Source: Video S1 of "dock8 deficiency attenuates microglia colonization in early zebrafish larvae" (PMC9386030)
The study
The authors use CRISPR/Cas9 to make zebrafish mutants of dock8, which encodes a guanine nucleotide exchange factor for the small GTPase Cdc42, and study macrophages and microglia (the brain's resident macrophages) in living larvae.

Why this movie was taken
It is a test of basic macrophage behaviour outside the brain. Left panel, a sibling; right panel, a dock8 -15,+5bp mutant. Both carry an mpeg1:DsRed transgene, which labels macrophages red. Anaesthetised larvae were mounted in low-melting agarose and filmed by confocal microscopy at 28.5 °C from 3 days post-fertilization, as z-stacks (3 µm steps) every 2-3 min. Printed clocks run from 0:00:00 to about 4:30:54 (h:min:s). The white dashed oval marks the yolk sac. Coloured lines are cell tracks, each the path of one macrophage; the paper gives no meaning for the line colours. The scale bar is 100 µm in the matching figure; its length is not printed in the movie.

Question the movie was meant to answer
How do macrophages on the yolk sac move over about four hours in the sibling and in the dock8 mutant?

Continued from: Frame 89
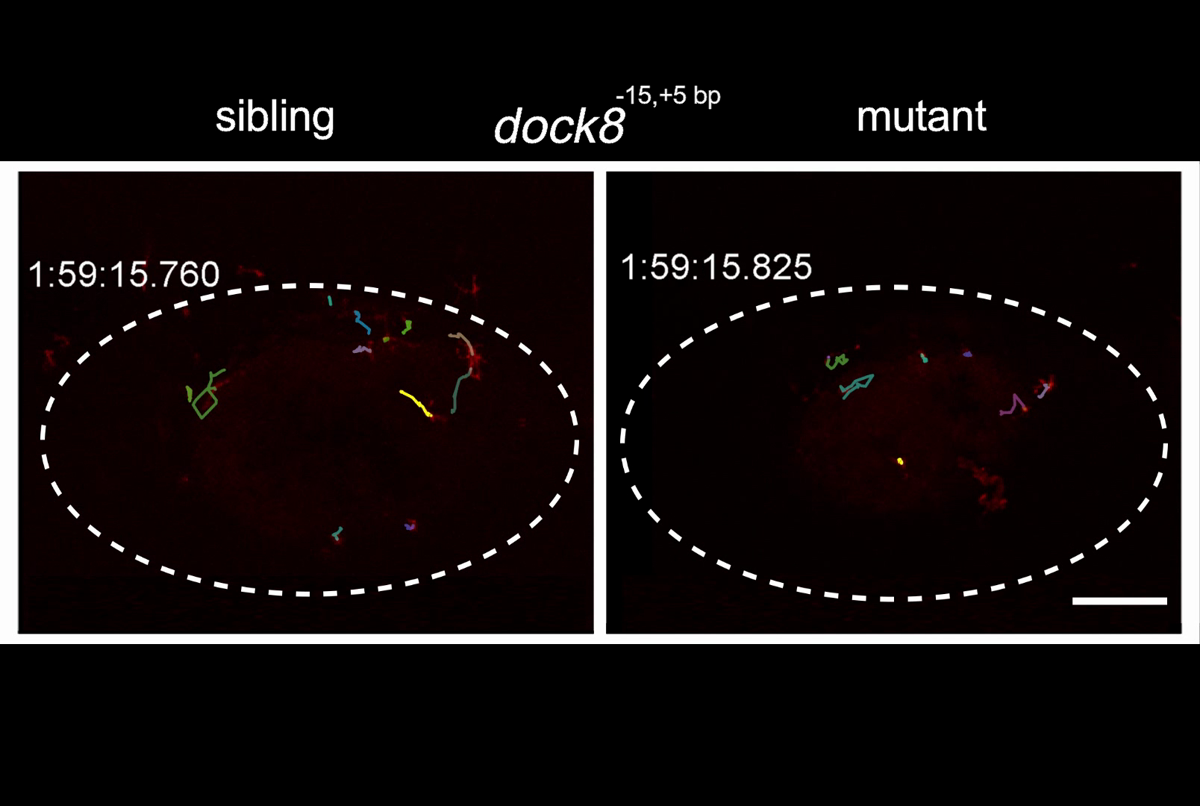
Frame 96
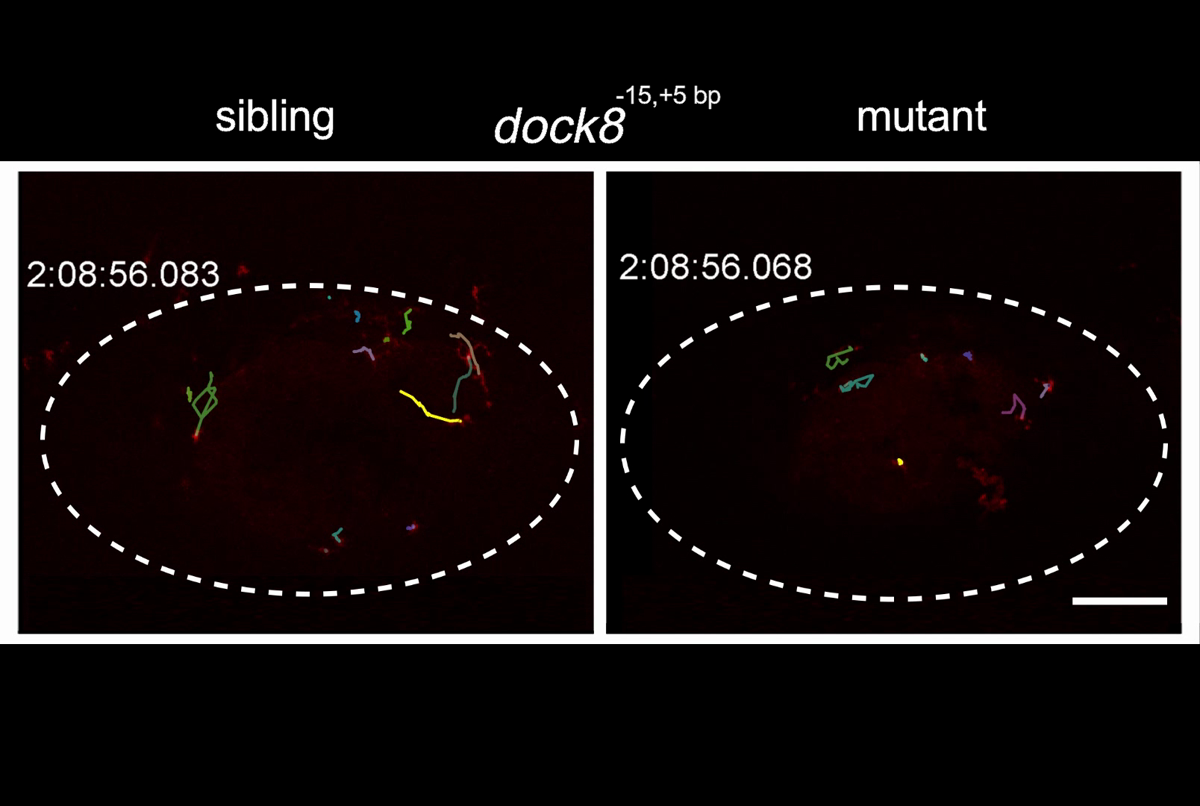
Macrophages in both larvae make abrupt moves here, though the longest belong to the sibling. The sibling cell that had looped on its flank reverses, cuts across its own loop and runs beyond it, covering roughly 50 µm in two 3-minute steps (if the bar is 100 µm). It then stops, its body small and bright in DsRed. It went the opposite way from its earlier stretch, so that extension was a losing front or a trailing tail. Probably actin assembly consolidated at the other end, and the rear was pulled in.

On the opposite flank, another sibling cell keeps its heading for about 30 µm, fastest at first and then nearly still. The two crowded sibling cells remain close, one moving past the other's track end, which suggests passing contact more than a stable pair.

One mutant cell, which had only hooked locally, shifts in a single 3-minute step toward a DsRed spot already lying ahead. Its track jumps about 25 µm; its bright signal has clearly left the old position and lies at least 15 µm on, but the two signals sit too close to fix the exact length. So a Dock8-deficient cell can match the speed of a sibling burst. Other mutant cells make short hooks of about 10 µm, and the central one stays parked, so the contrast in run length rests on two active sibling cells.

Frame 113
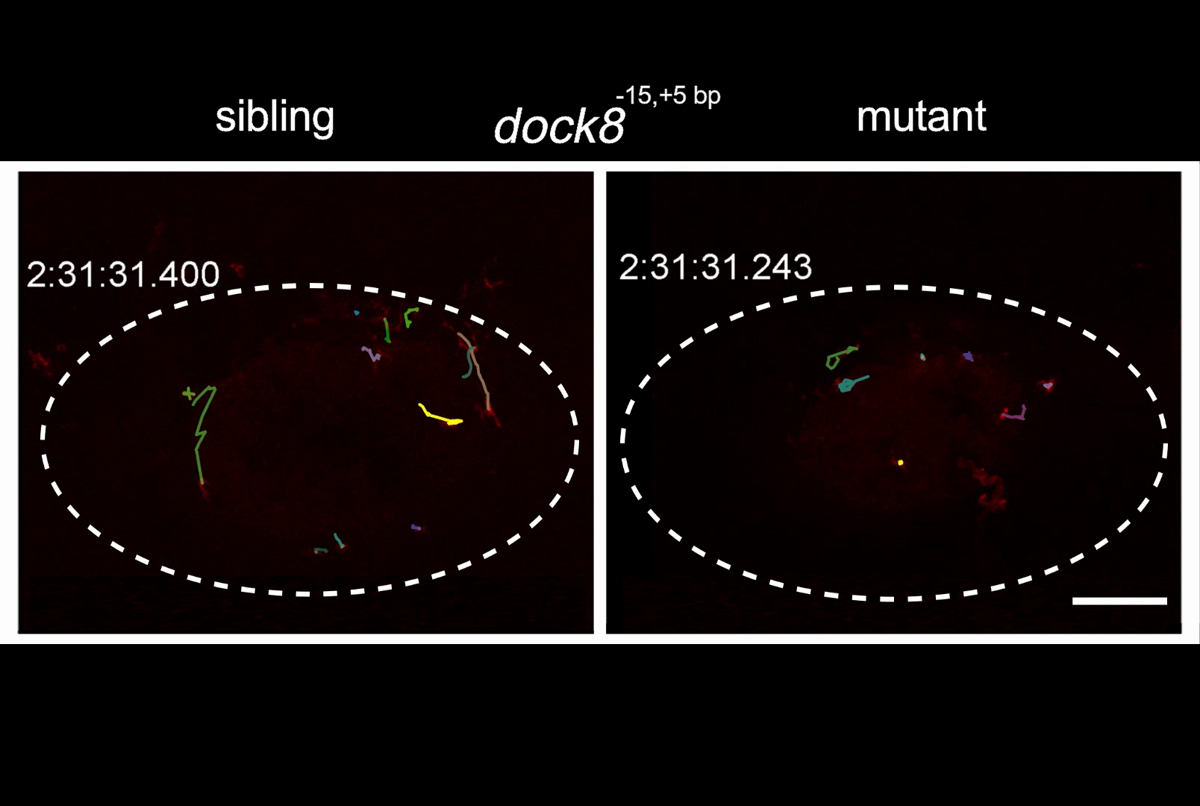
Macrophages in both larvae show that a pause can end in a new run, but sibling cells again go further. The sibling cell that had crossed its own loop steps sideways, zigzags slowly, then sends a process about 15-20 µm ahead of a nearly still body (if the bar is 100 µm). Its body follows about 35 µm over the next six minutes, with DsRed still reaching ahead. Unlike its earlier losing stretch, this front held, probably because adhesion anchored it while myosin pulled in the rear. On the opposite flank, another sibling cell runs about 40 µm early, then slows, while the previous runner there settles.

In the mutant, a right-flank macrophage shuffles locally, then steps sideways about 20 µm near the end; another jitters within a few micrometres, and the central cell stays parked. So restarting survives without Dock8. The shorter mutant runs still suggest weaker persistence, but the contrast continues to rest on few active sibling cells.

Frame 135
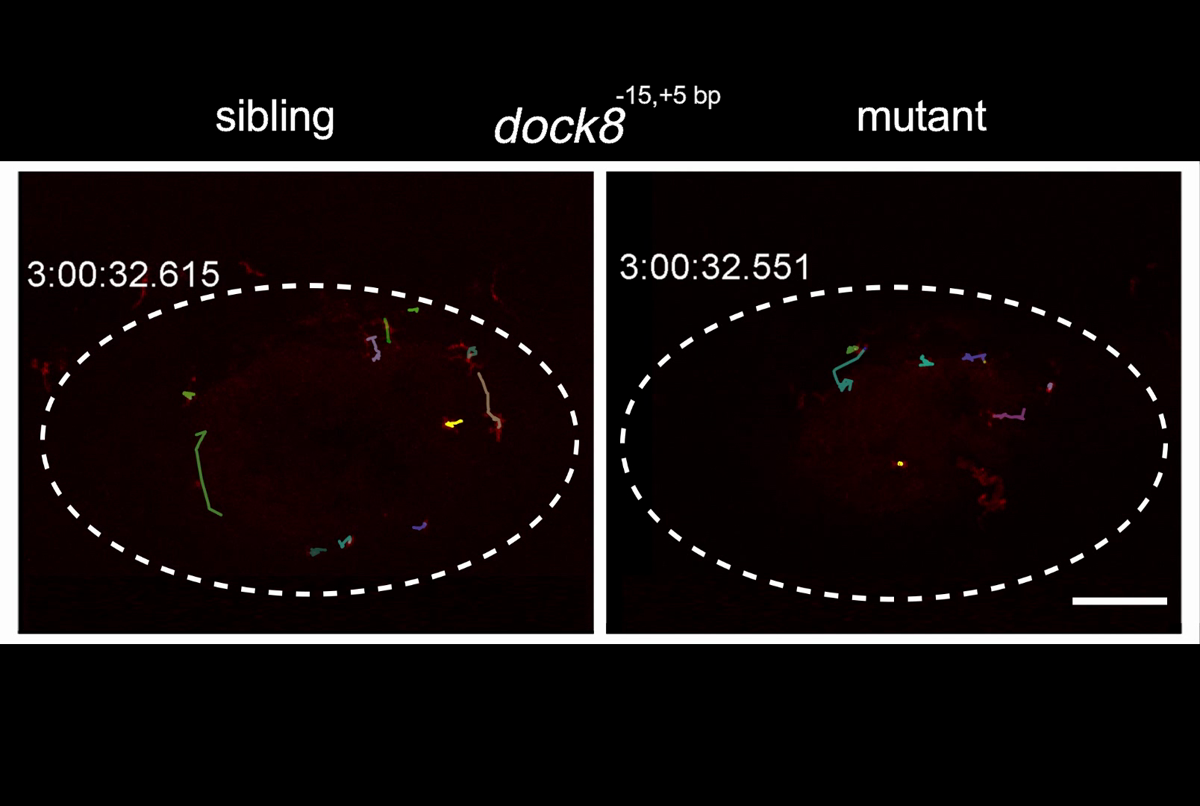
The longest clear run of this interval belongs to a mutant macrophage, so Dock8 is not needed for a sizeable, directed burst. That cell had been circling within a small area; by 2:41 it broke out about 20 µm sideways (if the bar is 100 µm), then its body rested for over ten minutes. During that rest DsRed stretched out on a new heading, reaching about 15 µm ahead by 2:54. The body then turned sharply that way and covered about 40 µm within some six minutes, ending beside its nearly still neighbour. The pause probably let this new front win adhesion and actin assembly, the same process-first sequence seen in the sibling; a cue from the neighbour is only a guess. Another mutant cell steps about 15 µm, while the central one stays parked.

In the sibling, the earlier flank runner goes another 30-40 µm and turns, but its track stops growing after 2:41. Little DsRed is visible there, so it may have been lost from view rather than stopped. The opposite-flank runner slows, and an upper cell steps about 15-20 µm. This weakens the earlier hint of poorer mutant persistence: which genotype runs further seems to depend on which few cells are active.

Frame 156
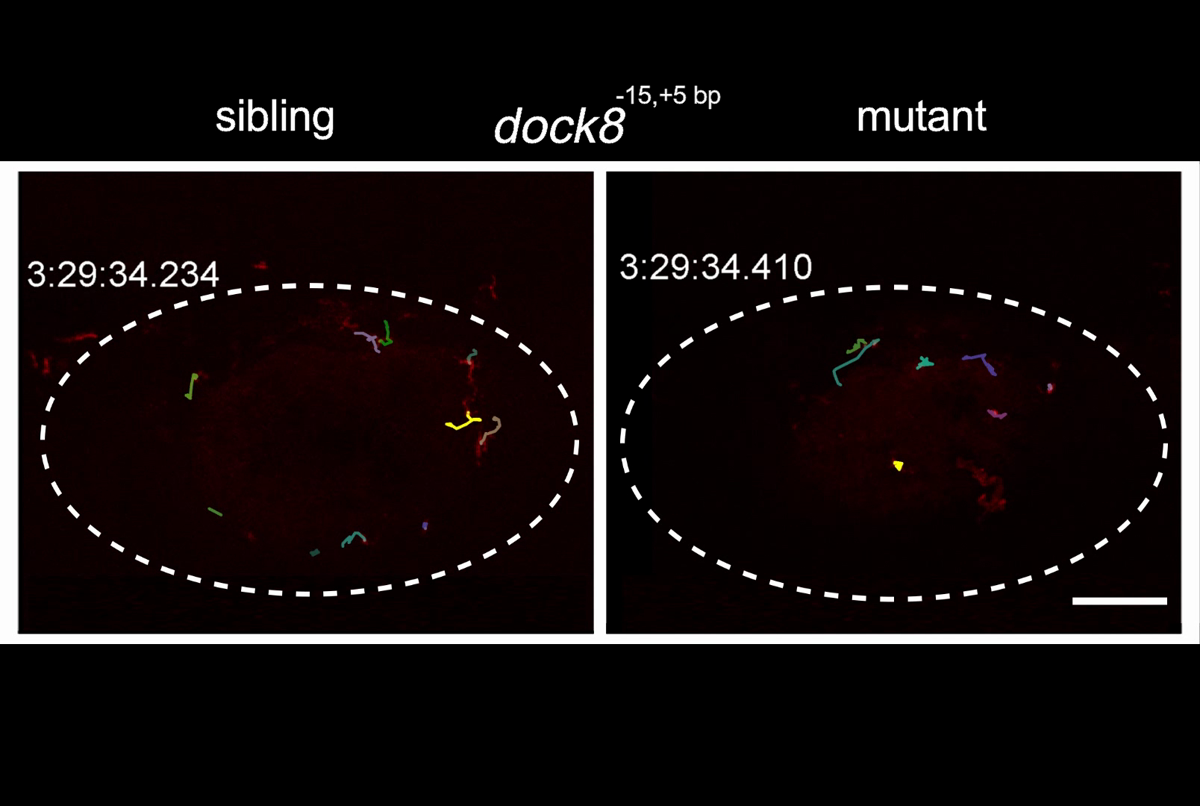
Macrophages in both larvae keep launching short runs from rest, and one sibling cell again puts its protrusion ahead of its body. On the sibling flank, a macrophage that had been circling in place had DsRed reaching beyond it, and by 3:10 its body was shifting that way. It gained about 20 µm (if the bar is 100 µm), then settled, so that process probably anchored. On the opposite flank, a sibling cell reverses and travels about 35 µm toward its curling neighbour, but by 3:26 it has backed off some 12 µm and turned aside, so attraction looks less likely. The longest run is untracked: an elongated DsRed-positive sibling cell skirts the outside of the yolk outline, covering perhaps 70 µm after 3:10.

In the mutant, the recent runner goes about 15 µm further by 3:04, so its whole run since 2:54 comes to roughly 55 µm in ten minutes, then rests near its neighbour. Another mutant cell steps about 15 µm. The central mutant cell shifts several micrometres after long stillness, so it may not be wholly immotile. Dock8-deficient cells can thus match the longer tracked sibling runs, although most mutant moves are again shorter; the lead keeps changing hands, leaving any persistence defect unproven.

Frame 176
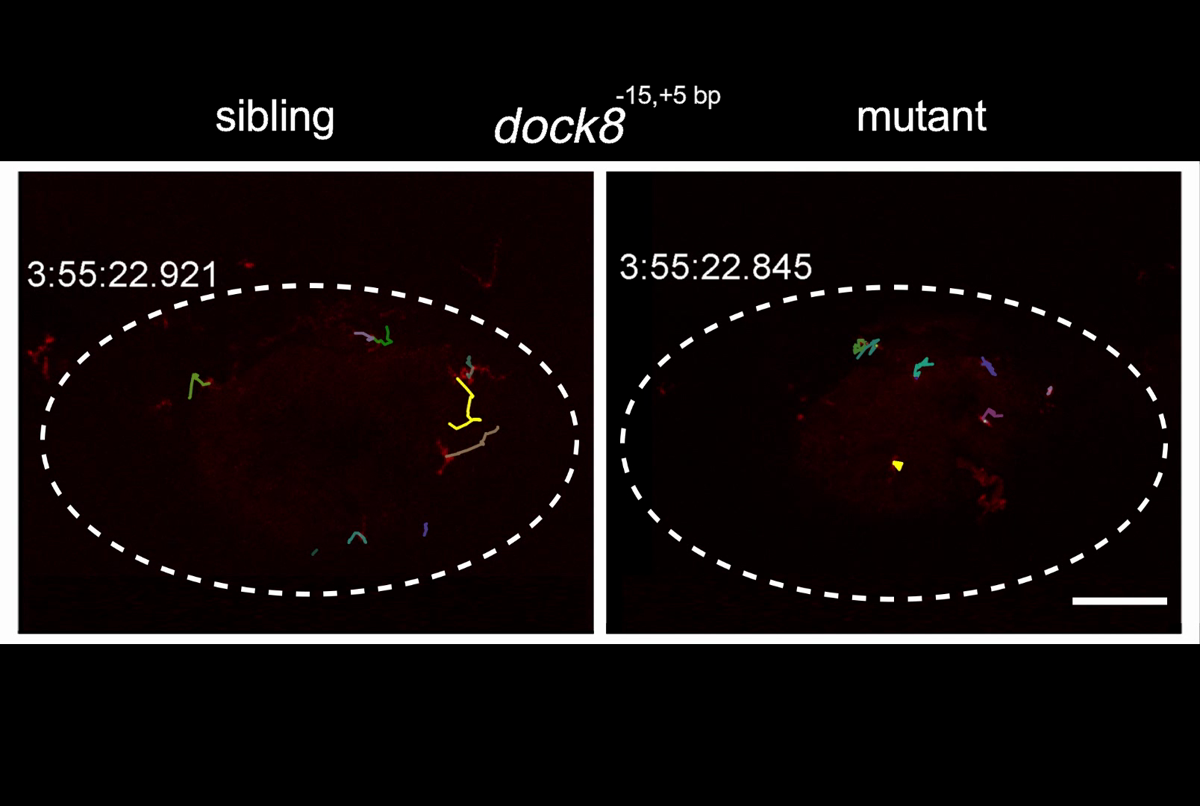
Two neighbouring sibling macrophages part company here, so the earlier approach between them now looks more like a chance crossing than lasting attraction. One turns along the flank toward the upper cell, runs about 20 µm by 3:36 (if the bar is 100 µm), pauses nearly ten minutes, then veers on by 3:52. The other stops curling and travels about 45 µm inward over the yolk, mostly between 3:42 and 3:52. DsRed branches ahead of its track end, probably a front anchored before the body follows. A cell on the opposite flank, long at rest, steps about 15 µm at the end. The untracked runner outside the yolk outline has joined the signal of a branched neighbour.

Mutant macrophages make only short hooks of about 10-15 µm; the recent runner stays beside its neighbour, and the central cell is still again. They keep re-steering without Dock8, but the longer runs are again the sibling's, from just two cells.

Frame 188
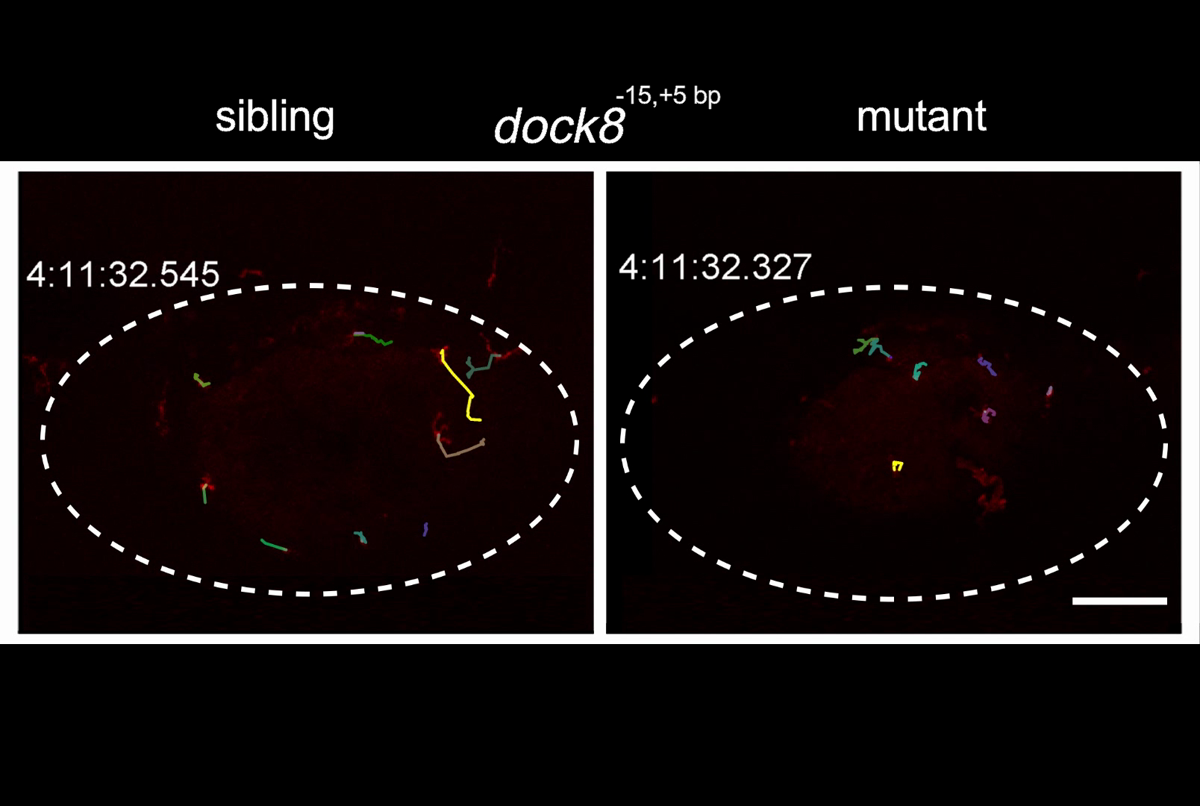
Sibling macrophages keep patrolling actively. The runner heading along the flank covers another 30 µm or so (if the bar is 100 µm), then slows by 4:08. The upper cell beside its path steps outward about 20 µm by 4:01 and then goes further, so they separate. Fly macrophages repel one another on contact [PMC4398973]; that could contribute here, but independent movement fits too. The inward runner turns sharply along one of its branches and gains only about 20 µm, so one competing protrusion probably won.

On the opposite flank, an untracked sibling macrophage elongates to roughly 50 µm with little travel. Two others become visible at 4:05; one brightens and branches over a short run, the other travels about 30 µm, mostly in the last step. They probably crawled into view, since new DsRed would take longer to build up.

In the mutant, the recent runner leaves its neighbour: DsRed reaches ahead of its body from about 3:58, and the body then follows by about 20 µm. A front can therefore be laid down first and followed without Dock8. The other mutant cells make only small hooks of about 10 µm. Sibling activity again dominates, with visibility favouring more sibling tracks.

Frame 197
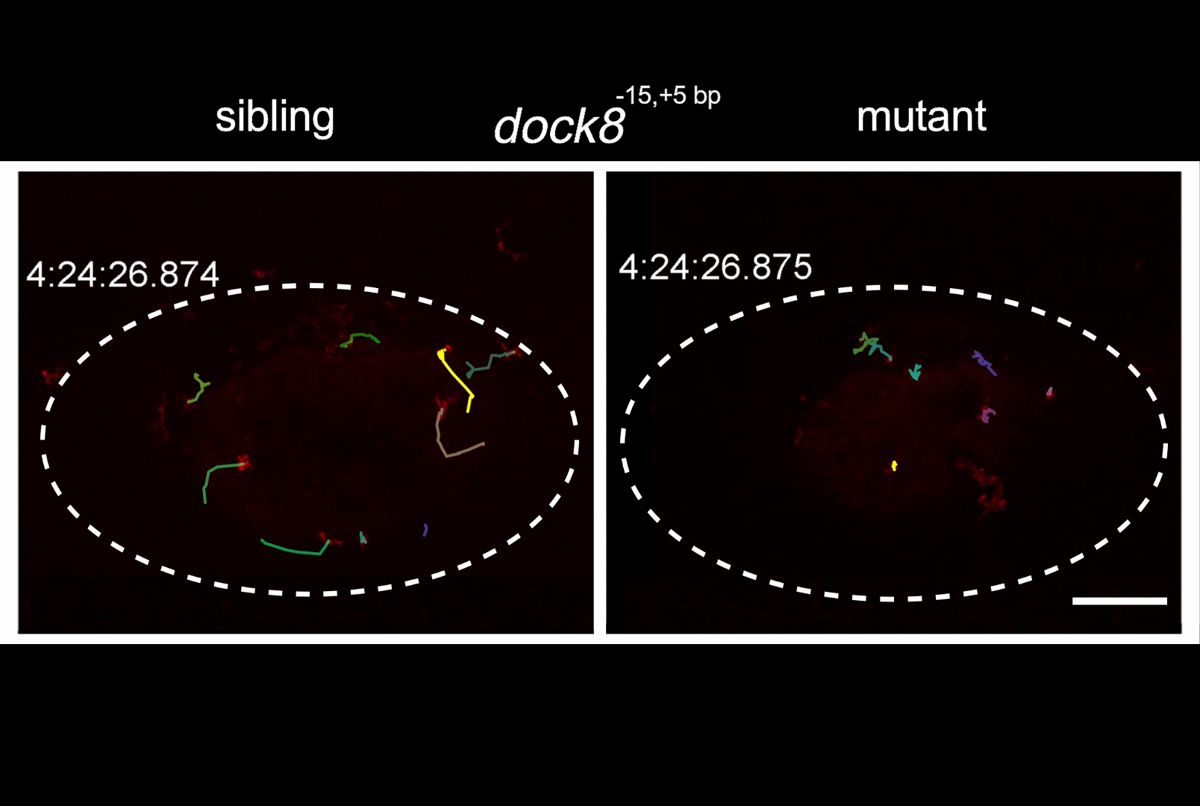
Two sibling macrophages that had recently come into view now make the main runs, so they are active patrollers. The branched one carries on along its heading, turns inward and makes most of its advance, about 25 µm (if the bar is 100 µm), between 4:18 and 4:21. It then nearly stops, which suggests that one branch became the dominant front. The other covers about 35 µm by 4:18, then bends sharply. Its DsRed spreads into processes near a quiet neighbour; contact or attraction is only a guess. The inward runner gains about 25-30 µm along its chosen branch, which supports that branch having won, while the flank runner rests.

Mutant macrophages again make hooks of about 10 µm or less. The central cell barely moves, and an untracked DsRed-positive object at the yolk margin brightens, then elongates, probably a macrophage reshaping or entering view. Local re-steering persists without Dock8. The sibling's longer runs still come from few cells, so they do not establish a motility defect.

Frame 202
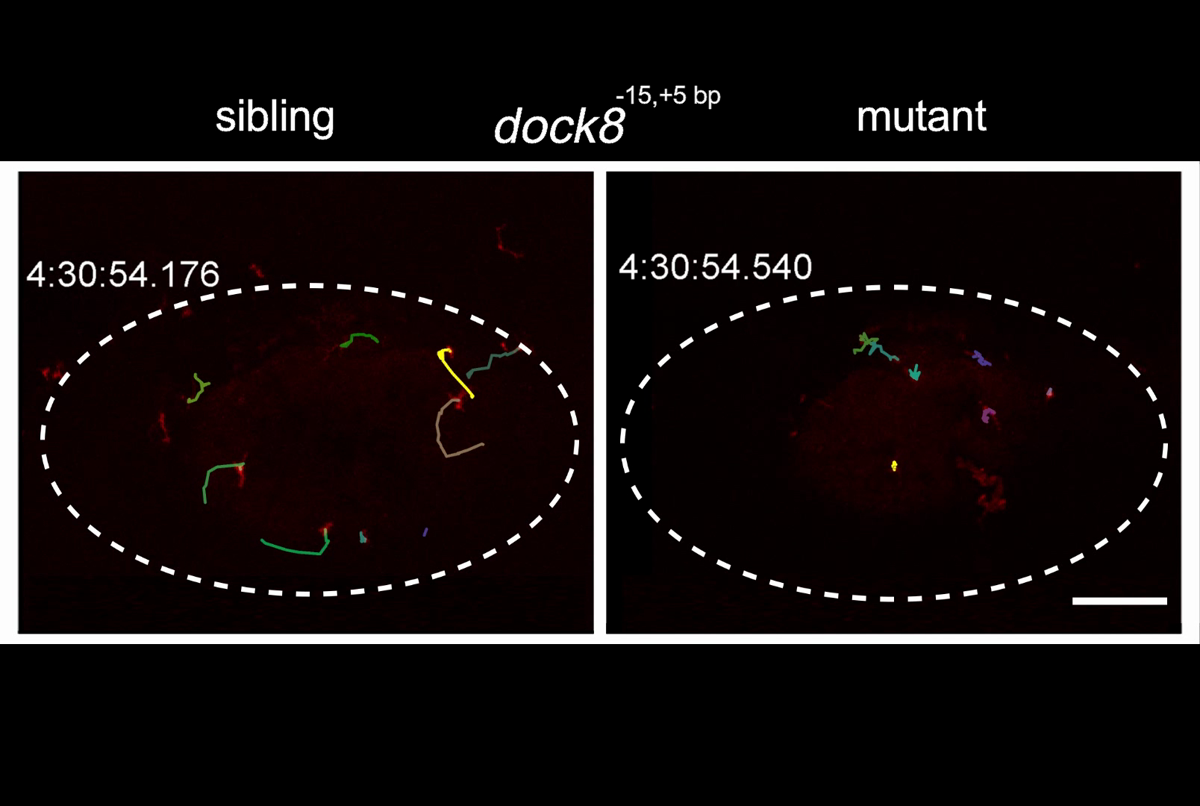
Sibling macrophages keep choosing between competing fronts as the recording ends. On the flank, the recently inward-turned cell sends a process one way by 4:27, then stretches nearly the opposite way by 4:30 with little body movement, so the first process probably failed to anchor. The other recent runner loses the process that had spread toward its quiet neighbour and moves about 10-15 µm inward instead (if the bar is 100 µm), which weakens the idea of attraction. The former inward runner curls on by about 20 µm, and the long untracked cell shortens from roughly 50 to 35 µm, probably by retracting an end.

Mutant macrophages barely move; the central cell and the extended patch stay put. Over four hours, Dock8-deficient cells have crawled, paused and re-steered, one running about 35 µm in the first quarter hour and later about 55 µm in ten minutes around 3:00, so basic motility on the yolk does not require Dock8. Sibling runs were more often longer, but with one larva of each genotype, a subtler speed or persistence defect remains unresolved.

